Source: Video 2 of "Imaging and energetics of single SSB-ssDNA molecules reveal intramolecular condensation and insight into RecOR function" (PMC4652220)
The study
The authors image single molecules of single-stranded DNA (ssDNA) coated with the E. coli ssDNA-binding protein SSB, and use force spectroscopy, to test how salt and partner proteins affect the complex. It is a cell-free experiment with purified components.

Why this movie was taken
It tests the effect of a temporary salt change when no free SSB is in solution. Denatured, biotinylated bacteriophage lambda DNA coated with SSB labelled with Alexa Fluor 488 (the only fluorescent signal, shown in grey) is tethered to a streptavidin-coated glass surface and extended by continuous buffer flow. Free protein was washed out beforehand. Sodium acetate is raised from 0 to 100 mM, then returned to 0; no SSB is in these buffers. Imaged by TIRF microscopy. Recording starts when the pump is turned on; new buffer needs about 40-50 s to reach the chamber. One panel, 270 frames, printed clock 0 to 538 s (about 2 s per frame). Scale bar 2 µm. The flow direction in this view is not stated.

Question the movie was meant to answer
Do the length and brightness of the SSB-coated ssDNA molecule change during and after a temporary salt increase without free SSB, and if so how?

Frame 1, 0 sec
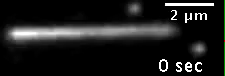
The system is one long single strand of lambda DNA carrying many SSB tetramers. In the cell, SSB protects exposed ssDNA during replication and repair and keeps hairpins from forming. Earlier work shows that each tetramer wraps DNA around its four OB folds in different modes, which interconvert with salt and with protein density on the DNA (PMC4582245). Low salt and dense protein favour the (SSB)35 mode, about 35 nucleotides per tetramer, and higher salt favours (SSB)65, about 65 nucleotides. Salt also screens the phosphate charges, so bare stretches become more compact.

The experiment asks whether a pulse of sodium acetate makes the bound tetramers rewrap the strand, and whether they stay on when none can be replaced from solution. Length reports compaction. Each frame appears scaled to its own brightest point, so Alexa Fluor 488 signal can be compared over time only against the nearby spots, and even then bleaching and height in the TIRF field blur it as a measure of retained SSB.

The complex is now in its starting, no-acetate state, since new buffer has not yet arrived. SSB coats it without obvious gaps along about 6.7 µm. That is far less than 48.5 kilobases of duplex would span (about 16 µm), as expected if the strand is wrapped and under modest tension. SSB signal is strongest at one end and declines toward the other. This could mean denser packing at a slack free end, or a tethered end closer to the surface, so I cannot yet assign the anchor.

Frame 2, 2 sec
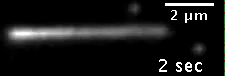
The complex has not yet met acetate, since the new buffer is still some 40 s away, so this interval shows only how the SSB-coated strand behaves at rest under flow. The faint end sits about 0.3 µm further in and its edge is more diffuse, while the bright end holds its place. That is probably thermal motion of a flow-stretched polymer, whose free end carries the least tension and wanders most. One step this small is not evidence of compaction or rewrapping.

It does hint that the bright end is the anchor, held close to the glass where TIRF excitation is strongest, and that the faint end is free; more frames are needed to confirm this.

The SSB signal also appears to drop along the outer strand, and the isolated spots dim by about 40% with it, while the brightest part of the strand stays at the same level. Rescaling of the frame to a brighter anchor end explains all three better than tetramers leaving the DNA.

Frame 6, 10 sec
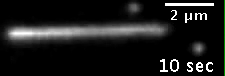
The complex is still in its starting state, with acetate yet to arrive, and the SSB coat shows no net change. The strand wavers between about 6.3 and 6.5 µm from 4 to 10 s, its faint end moving by about 0.1 µm either way, so these seconds set the short-term noise against which any salt response must be judged. It remains about 0.3 µm shorter than in the very first frame.

The signal that seemed lost along the outer strand is back within two seconds. With no free SSB to refill the DNA, lost tetramers could not be replaced this way, so the protein has probably stayed bound. The nearby spots return to nearly their first level together with it, which rules out bleaching and fits frame-by-frame brightness scaling.

Because the bright end sets that scale, its steady brightness says little about the tether. The better evidence that it is the anchor is that it keeps its place while the other end moves.

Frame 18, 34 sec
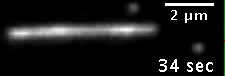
The SSB-coated strand is beginning to shorten. After a small step at 12 s, its free end holds within about 0.1 µm to 26 s, near 6.2 µm, then draws in to about 5.9 µm by 32-34 s, roughly 0.45 µm short of its 10 s length. The bright end stays put, which further supports it as the anchor.

The timing is ahead of the expected 40-50 s, so acetate is not the obvious cause. Flow settling after the pump starts is one possibility. Another is slow adjustment to the loss of free protein: in optical tweezers, removing free SSB makes excess tetramers leave and the remaining ones wrap more DNA, shortening the complex (PMC7897507). An early edge of salt would be a third. The movie cannot separate them.

Two SSB-rich patches stand out, about 2 µm and 4.7 µm from the anchor; the outer one first appears around 12-14 s and both are clear at 34 s. With no free SSB, local bunching of bound protein or stretches dipping closer to the glass are likelier than new binding. There is no sign of substantial SSB loss.

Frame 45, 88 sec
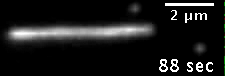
The SSB-coated strand recoils abruptly, then recovers without collapsing. Between 44 and 46 s its free end snaps in by about 0.4 µm to a length of 5.4 µm, with SSB concentrated behind it. It relaxes to about 5.7 µm by 52 s and 6.0 µm by 68 s, then settles near 5.8 µm.

The recoil falls within the expected window of acetate arrival, so the incoming buffer may have disturbed the flow, but a brief fold or contact with the glass could look the same. Recovery within about 20 s argues against lasting rewrapping. Overall the strand is about 0.6 µm shorter than at 10 s, most of it lost before 44 s, and the shortening is not yet progressive. The strand may not have met the full 100 mM. Alternatively, tetramers packed tightly in a low-footprint mode may have little bare DNA to wrap unless neighbours leave or slide.

The outer SSB-rich patch varies in strength but keeps its place, about 4.8 µm from the anchor, while the free end moves in and out beyond it. That suggests a spot where the strand dips toward or touches the glass rather than a coil carried with the end. The coat stays continuous, with no clear protein loss.

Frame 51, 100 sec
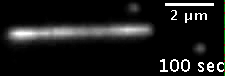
The SSB-coated strand is still extended about a minute after acetate should have begun to arrive, and no abrupt compaction is visible. Its length drifts from about 5.8 to 5.7 µm, within its earlier wavering.

What lasts longer is the uneven SSB signal. The outer fifth brightens modestly from 90 to 100 s while the middle is comparatively dim, and the nearby spots do not brighten to match. The patch behind this still sits about 4.8 µm from the anchor, where it has been since well before any salt response. With no free SSB, a stretch held close to the glass, or some slack gathered there, is likelier than new binding. Tension is lowest toward the free end, so salt-driven wrapping would be easiest there, but without clear shortening that remains a guess.

The coat shows no gaps or substantial loss of signal, so most tetramers have probably stayed bound.

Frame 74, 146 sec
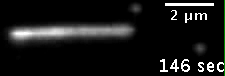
The SSB-coated strand is now compacting, its first sustained change beyond the earlier wavering. Its free end draws in steadily by about 0.65 µm from 100 to 124 s, then by only another 0.2 µm to 146 s, leaving the complex near 4.9 µm, about 14% shorter. The opposite end barely moves, which makes it the anchor with good confidence.

Acetate has probably built up enough to shift tetramers toward modes that wrap more nucleotides each, with screening of bare stretches helping. A lasting drop in flow could look similar. My idea that tight packing prevented wrapping now looks weaker; a late or gradual salt rise fits better.

The slowing begins as the free end reaches the SSB-rich patch, which stays about 4.8 µm from the anchor and becomes a bright cap only because the end has retracted to it. A temporary hold on the glass at that place is therefore a good alternative to a new balance with flow tension. The cap dims by 146 s, through lift from the glass, redistribution or some local SSB loss. The coat remains continuous, so wholesale dissociation does not explain the shortening.

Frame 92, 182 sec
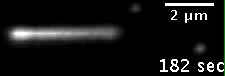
The SSB-coated strand is still compacting. Its free end draws in by nearly 0.6 µm between 146 and 182 s, mostly after 152 s, leaving the complex near 4.3 µm while the anchor holds. Shortening resumes as the end draws clear of the place where the bright cap had sat, which supports a brief hold on the glass there rather than an approach to balance.

A gradual inward creep without large jumps fits many tetramers each wrapping a little more DNA as acetate rises or as they slowly rearrange. Contacts between tetramers could also fold the strand.

If all SSB stayed visible, shortening should concentrate its signal. Measured against the nearby spots, the anchor end brightens by about a tenth, but the outer fifth dims slightly as the cap disappears. Some tetramers may have been displaced as neighbours took up more DNA, but bleaching or lift of the free end out of the TIRF field could also explain it. The coat remains continuous, so wholesale SSB loss is still unlikely.

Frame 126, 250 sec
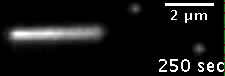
The SSB-coated strand keeps compacting, but more slowly, and may be nearing a balance with flow tension. Its free end draws in by about 0.6 µm, mostly by 228 s, then wavers by roughly 0.1 µm to 250 s. The complex is now near 3.7 µm, about a third shorter than before compaction. The earlier lull proved temporary, so I would not yet call this a plateau.

As it shortens, the strand's middle and outer half gain 12-17% in SSB signal relative to the nearby spots, about what a 14% shortening should give if the protein is retained. With no free SSB, this fits bound tetramers being drawn closer together, and makes height in the TIRF field the likelier reason for the outer dimming at 182 s.

Retention also constrains the mechanism. A fully packed 35-nucleotide coat could not all convert to 65 without losing nearly half its tetramers; in optical tweezers, excess SSB does leave when the rest wraps more (PMC7897507). The strand therefore probably had spare bare DNA to wrap, or is also folding through tetramer contacts.

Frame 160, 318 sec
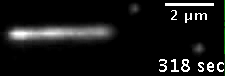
The SSB-coated strand has stopped compacting and is probably starting to re-extend. Its free end stays within about 0.1 µm of its 250 s position until roughly 298 s. It then moves outward by about 0.35 µm in two steps, a small one near 300 s and a larger one of about 0.25 µm between 312 and 314 s, leaving the complex near 4.1 µm while the anchor holds. This is the largest outward movement since compaction began and exceeds the earlier wavering, though it is recent enough that a rise in flow could explain it.

The direction fits acetate beginning to wash out. As salt falls, tetramers would release some wrapped DNA and return toward a smaller footprint, and phosphate repulsion would stiffen any bare stretches. The moment of the buffer switch is not given, so this remains an inference.

SSB signal remains continuous. Relative to the nearby spots, the outer half is steady or slightly brighter while the strand stays short, then dims by about a tenth as it lengthens, as expected if the same tetramers are spread over a longer strand.

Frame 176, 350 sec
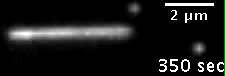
The SSB-coated strand is now clearly re-extending, confirming the turn suggested at 318 s. Its free end moves outward by about 0.8 µm while the anchor holds, bringing the complex to about 4.9 µm and recovering a little over half of the length lost since 100 s. Extension is slow until 328 s, then faster, with a small recoil at 344 s no larger than thermal wavering. The overall pace approaches that of the first fast shortening.

Falling acetate is the likeliest cause: tetramers probably release part of their wrapped DNA and return toward a smaller footprint, while contacts between tetramers may loosen and bare stretches stiffen. With no free SSB, this recovery needs no new protein, so the compaction was at least partly reversible by rearrangement of bound tetramers.

SSB still coats the lengthening strand without gaps. The outer part looks brighter at 350 s, but the nearby spots brighten more, so this does not indicate SSB gain; the coat is being spread thinner. Whether the strand regains its length before compaction remains open.

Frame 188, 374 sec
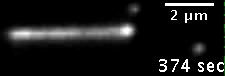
The SSB-coated strand has paused in its re-extension. Its free end moves outward by at most about 0.15 µm, nearly all of it by 352 s, then wavers by under 0.1 µm, so the complex stays near 5.0 µm, still short of its 5.7 µm before compaction. Slow unwrapping while the remaining acetate washes out could cause a pause, but the place suggests another cause: the end has stalled about where it slowed during shortening, just beyond the spot where the outer SSB-rich patch lay.

The clearest change is at that spot, where SSB signal flares briefly at 354 s, fades, then builds from 366 s into a bright cap that is compact by 374 s. The nearby spots do not brighten, so illumination is not the cause, and no free SSB is available to bind. The strand is probably touching or sticking to the glass there, with slack gathering around the contact. Since the same position slowed the end in both directions, this fits better than a coil that merely follows the free end, though contact itself cannot be seen. The coat remains continuous, so SSB still appears largely retained.

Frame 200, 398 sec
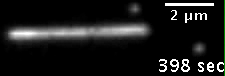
The SSB-coated strand has resumed re-extending, so the pause was not its final length. Its free end moves outward by about 0.6 µm while the anchor holds, slowly to 382 s, then in steps with a brief recoil from 386 to 390 s. The complex reaches about 5.6 µm, close to its length before compaction.

The brightest part of the SSB-rich cap does not travel with the end. It stays about 4.8 µm from the anchor to about 390 s while the end moves out past it, lengthening by 386 s and tightening again during the recoil. By 398 s the signal has spread into the outer part of the strand. A patch that keeps its place on the glass supports local sticking or close contact with the surface, which the growing flow tension probably pulls free in steps. Meanwhile falling acetate probably lets tetramers release wrapped DNA and loosens contacts between them.

A faint dip in SSB signal just beyond the middle is not a clear gap. Near-complete recovery without free SSB strengthens the case for rearrangement of retained tetramers.

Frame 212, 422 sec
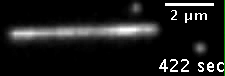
The SSB-coated strand has regained essentially its pre-compaction length, though its outer part is now unusually mobile. While the anchor holds, the free end reaches about 6.0 µm by 406-410 s, snaps back about 0.6 µm by 414 s, then overshoots to about 6.3 µm at 420 s. It ends near 5.95 µm, about 0.35 µm beyond its 398 s position.

A recoil and overshoot within about 10 s is too quick to follow the gradual acetate washout. It probably reflects thermal coiling of the low-tension end, a flow pulse, or a fold or surface contact that holds briefly and lets go. The earlier 0.1-0.2 µm wavering therefore understates how far this end can move, although the longer trends remain much larger.

SSB forms a compact cap during the recoil because the end draws back close to the bright patch; as the end moves out again, the patch is left about 1 µm inside it, still about 4.8 µm from the anchor. It keeps that place through swings of nearly 1 µm, so the strand probably remains close to the glass there. The continuous coat supports reversible rearrangement of mostly retained tetramers.

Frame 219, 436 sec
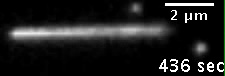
The SSB-coated strand has now returned to about its starting length, so the shortening appears essentially fully reversible without free SSB. Its free end holds until 426 s, draws in by about 0.2 µm at 428 s, then reaches outward by 432 s and ends about 0.4 µm beyond its 422 s position. The complex is now near 6.3 µm, matching the first ten seconds of the movie, although one frame of such a mobile end is not yet a stable length.

The SSB-rich patch about 4.8 µm from the anchor weakens as the strand extends, leaving the coat more even. Flow has probably drawn out slack or lifted that stretch from the glass, as low salt lets tetramers release wrapped DNA and return to a smaller footprint.

The coat is still continuous. This argues against major SSB loss, but bare DNA also stiffens at low salt, so length alone cannot prove that every tetramer stayed bound.

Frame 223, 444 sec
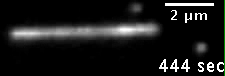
The SSB-coated strand relaxes back from its 436 s reach, so that length was a brief maximum rather than a settled value. While the anchor holds, the free end draws in by about 0.3 µm by 438 s, holds to 442 s and gives up a little more by 444 s. The complex is now about 5.9 µm, roughly 0.4 µm shorter and close to its 422 s length. This is within the end's recent mobility, so thermal recoil, a small flow change or a renewed contact with the glass fits better than renewed salt-driven compaction.

As the end retracts, SSB signal builds again a little over 1 µm inside it, at the same distance from the anchor as before. The nearby spots look dimmer only as this patch becomes bright enough to set the frame's scale, and the patch gains against them. Since no free SSB can bind, slack is probably gathering bound tetramers there, or that stretch dips closer to the glass. The coat stays continuous, still consistent with largely retained SSB.

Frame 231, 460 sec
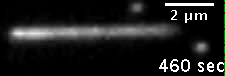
The SSB-coated strand stalls, then releases abruptly. From 444 to 458 s its free end stays within about 0.1 µm, keeping the complex near 5.9 µm. By 460 s the end has shot outward by roughly 0.75 µm to about 6.6 µm, within the starting range, while the anchor holds.

During the stall, the SSB-rich patch leaves its usual place and slides about 0.7 µm toward the anchor, and the strand develops a slight sideways bend there. A steady end with a bent, slack segment behind it suggests a hold, probably sticking to the glass where the patch had repeatedly sat; a fold held by tetramer contacts is also possible. That fits better than free thermal recoil.

On release, the strand straightens and the patch disperses, and the outer part's signal falls by about half relative to the nearby spots. It has probably lost its slack, lifted from the glass, or both. The coat remains continuous, with no clear sign of tetramer loss.

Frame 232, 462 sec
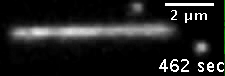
The SSB-coated strand stays almost fully extended after its sudden release, giving back only about 0.15 µm at the free end while the anchor holds. At roughly 6.5 µm it is still within its starting range, and this small recoil is ordinary for such a mobile end.

The SSB signal changes more than the length does. Within two seconds the anchor end dims by about a quarter relative to the nearby spots, and the brightest point moves about 1 µm out. The middle also looks brighter, but so do the spots, so most of that is the frame rescaling to a dimmer anchor end. Even the fastest spreading of SSB reported on long ssDNA, about 170,000 nt²/s (PMC12214019), would cover only about 0.1 µm of this strand in that time, and no free SSB is available to bind. More likely, the anchor end has lifted slightly from the glass or lost slack as the strand readjusted after release.

The outermost part regains a little signal despite the long extension, so its dimness at 460 s probably reflected height as well as spreading. The coat remains continuous, with no evident SSB loss.

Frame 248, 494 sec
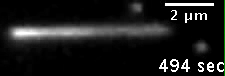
The SSB-coated strand holds its restored length, then recoils sharply at the end of the interval. From 462 s its free end moves back and forth by 0.2-0.4 µm, between about 6.5 and 6.9 µm, and reaches about 7.0 µm at 490-492 s. By 494 s it has snapped back about 0.6 µm to 6.4 µm while the anchor holds. Even after the recoil the strand is as long as in the first ten seconds, as expected if low salt has returned the tetramers to a smaller footprint.

The inner half keeps two brighter patches until about 490 s, too long for a momentary readjustment. At the recoil, the anchor end brightens nearly two-fold against the nearby spots within two seconds and once again dominates the strand, while the rest changes little relative to them. The spots and outer half look dimmer mainly because the frame is scaled to this brighter end. With no free SSB, slack gathering near the anchor or that end dropping back toward the glass would explain it, and slack there would also fit the shorter reach.

The coat stays continuous, still favouring retained SSB.

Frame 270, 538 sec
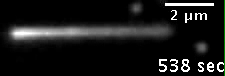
The SSB-coated strand has settled at its starting length, about 6.5 µm in this last frame, with no further trend. While the anchor holds, the free end reaches about 6.7-6.9 µm by 502-508 s, draws back to about 6.4 µm by 530 s, then recovers slightly. This is probably thermal wavering around a restored balance between flow tension and the low-salt form of the complex.

The strand has therefore completed a cycle, shortening to about 3.7 µm and re-extending without free SSB. Retained tetramers probably wrapped more DNA per tetramer as acetate rose and released it as acetate fell, although folding through tetramer contacts and screening of bare stretches may have contributed.

SSB signal still runs continuously from a bright anchor to a dimmer free end, much as at the start, and the outer SSB-rich patch does not return. Measured against the nearby spots, the strand's total signal is within about a tenth of its value in the first seconds and about a fifth below that of 16-100 s. That argues against major SSB loss, but bleaching, TIRF height and frame-by-frame scaling mean that modest loss cannot be excluded.

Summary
SSB tetramers wrap single-stranded DNA, so the length of this anchored, flow-stretched strand reflects wrapping, folding and tension together. The complex begins at about 6.7 µm and eases to 5.9 µm by 40 s, before acetate is expected. After a brief recoil at 46 s it holds near 5.7-6.0 µm to 100 s. It then compacts, retracting from its free end to about 4.9 µm by 146 s, 4.3 µm by 182 s and 3.7 µm by 250 s, where it stays until about 298 s. Re-extension follows, reaching about 4.9 µm by 350 s, pausing to 374 s and touching 6.3 µm at 420 and 436 s. After a stall, a sudden release at 460 s and a sharp recoil at 494 s, the strand wavers around its starting length to 538 s.

SSB coats the strand continuously throughout. Bound tetramers probably wrapped more DNA as acetate rose and released it as acetate fell, perhaps helped by contacts between tetramers and by charge screening of bare stretches. The local salt concentration is not visible, so the link to acetate rests on timing and reversibility. A companion movie without free SSB supports it: with 400 mM acetate, a strand starts to shorten at about 52 s, collapses to under 1 µm and then re-extends.

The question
Length is answered clearly for this molecule: it shortens by about a third from its 100 s length (about 45% from the start), then recovers essentially fully without free SSB. Compare 0 and 100 s with 250 s, then 350, 436 and 538 s.

Brightness is answered only partly, because each frame appears scaled to its own brightest point and raw brightness cannot be compared over time. Measured against the two nearby spots, the strand's total signal is about 30% lower when compacted than at 16-100 s, then returns at 538 s to within about a tenth of its value in the first seconds. With no SSB to rebind, that recovery means the dip cannot be mainly protein loss; clipping of the brightest points and TIRF height are likelier. Major loss is therefore unlikely, but a fifth or so could be missed. Unscaled intensities and more molecules are needed. Length and brightness alone cannot identify wrapping modes.

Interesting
1. Compaction and recovery each take over 100 s, yet in a companion movie of another SSB-coated strand raised to 100 mM acetate, most of a similar shortening (about 6.7 to 4.2 µm) takes under 15 s. The complex itself can therefore respond quickly. Slow buffer exchange here, or the lack of free SSB, could set the pace. Confidence is high in the slowness, low in its cause. A dye tracer in the buffer and the same switch with and without free SSB would separate them.

2. Shortening by a third with SSB apparently retained suggests spare bare DNA or folding through tetramer contacts, since a full 35-nucleotide coat could not all convert to the 65 mode without losing nearly half its protein. In optical tweezers, removing free SSB lets excess tetramers leave and the rest wrap more (PMC7897507), which might also explain the drift before 44 s. Confidence is moderate. Varying SSB density, and testing SSB lacking its disordered C-terminal linker, would help.

3. An SSB-rich patch sits about 4.8 µm from the anchor before compaction and again during re-extension, and the free end slows near it in both directions. From 444 s the strand stalls, bends and lets go at 460 s; the patch then disappears. Local sticking to the glass explains the fixed position better than folds carried along the strand, so these pauses are probably not wrapping steps. Confidence is moderate. Different surface passivation, and optical-tweezer stretching away from the glass, would test it.

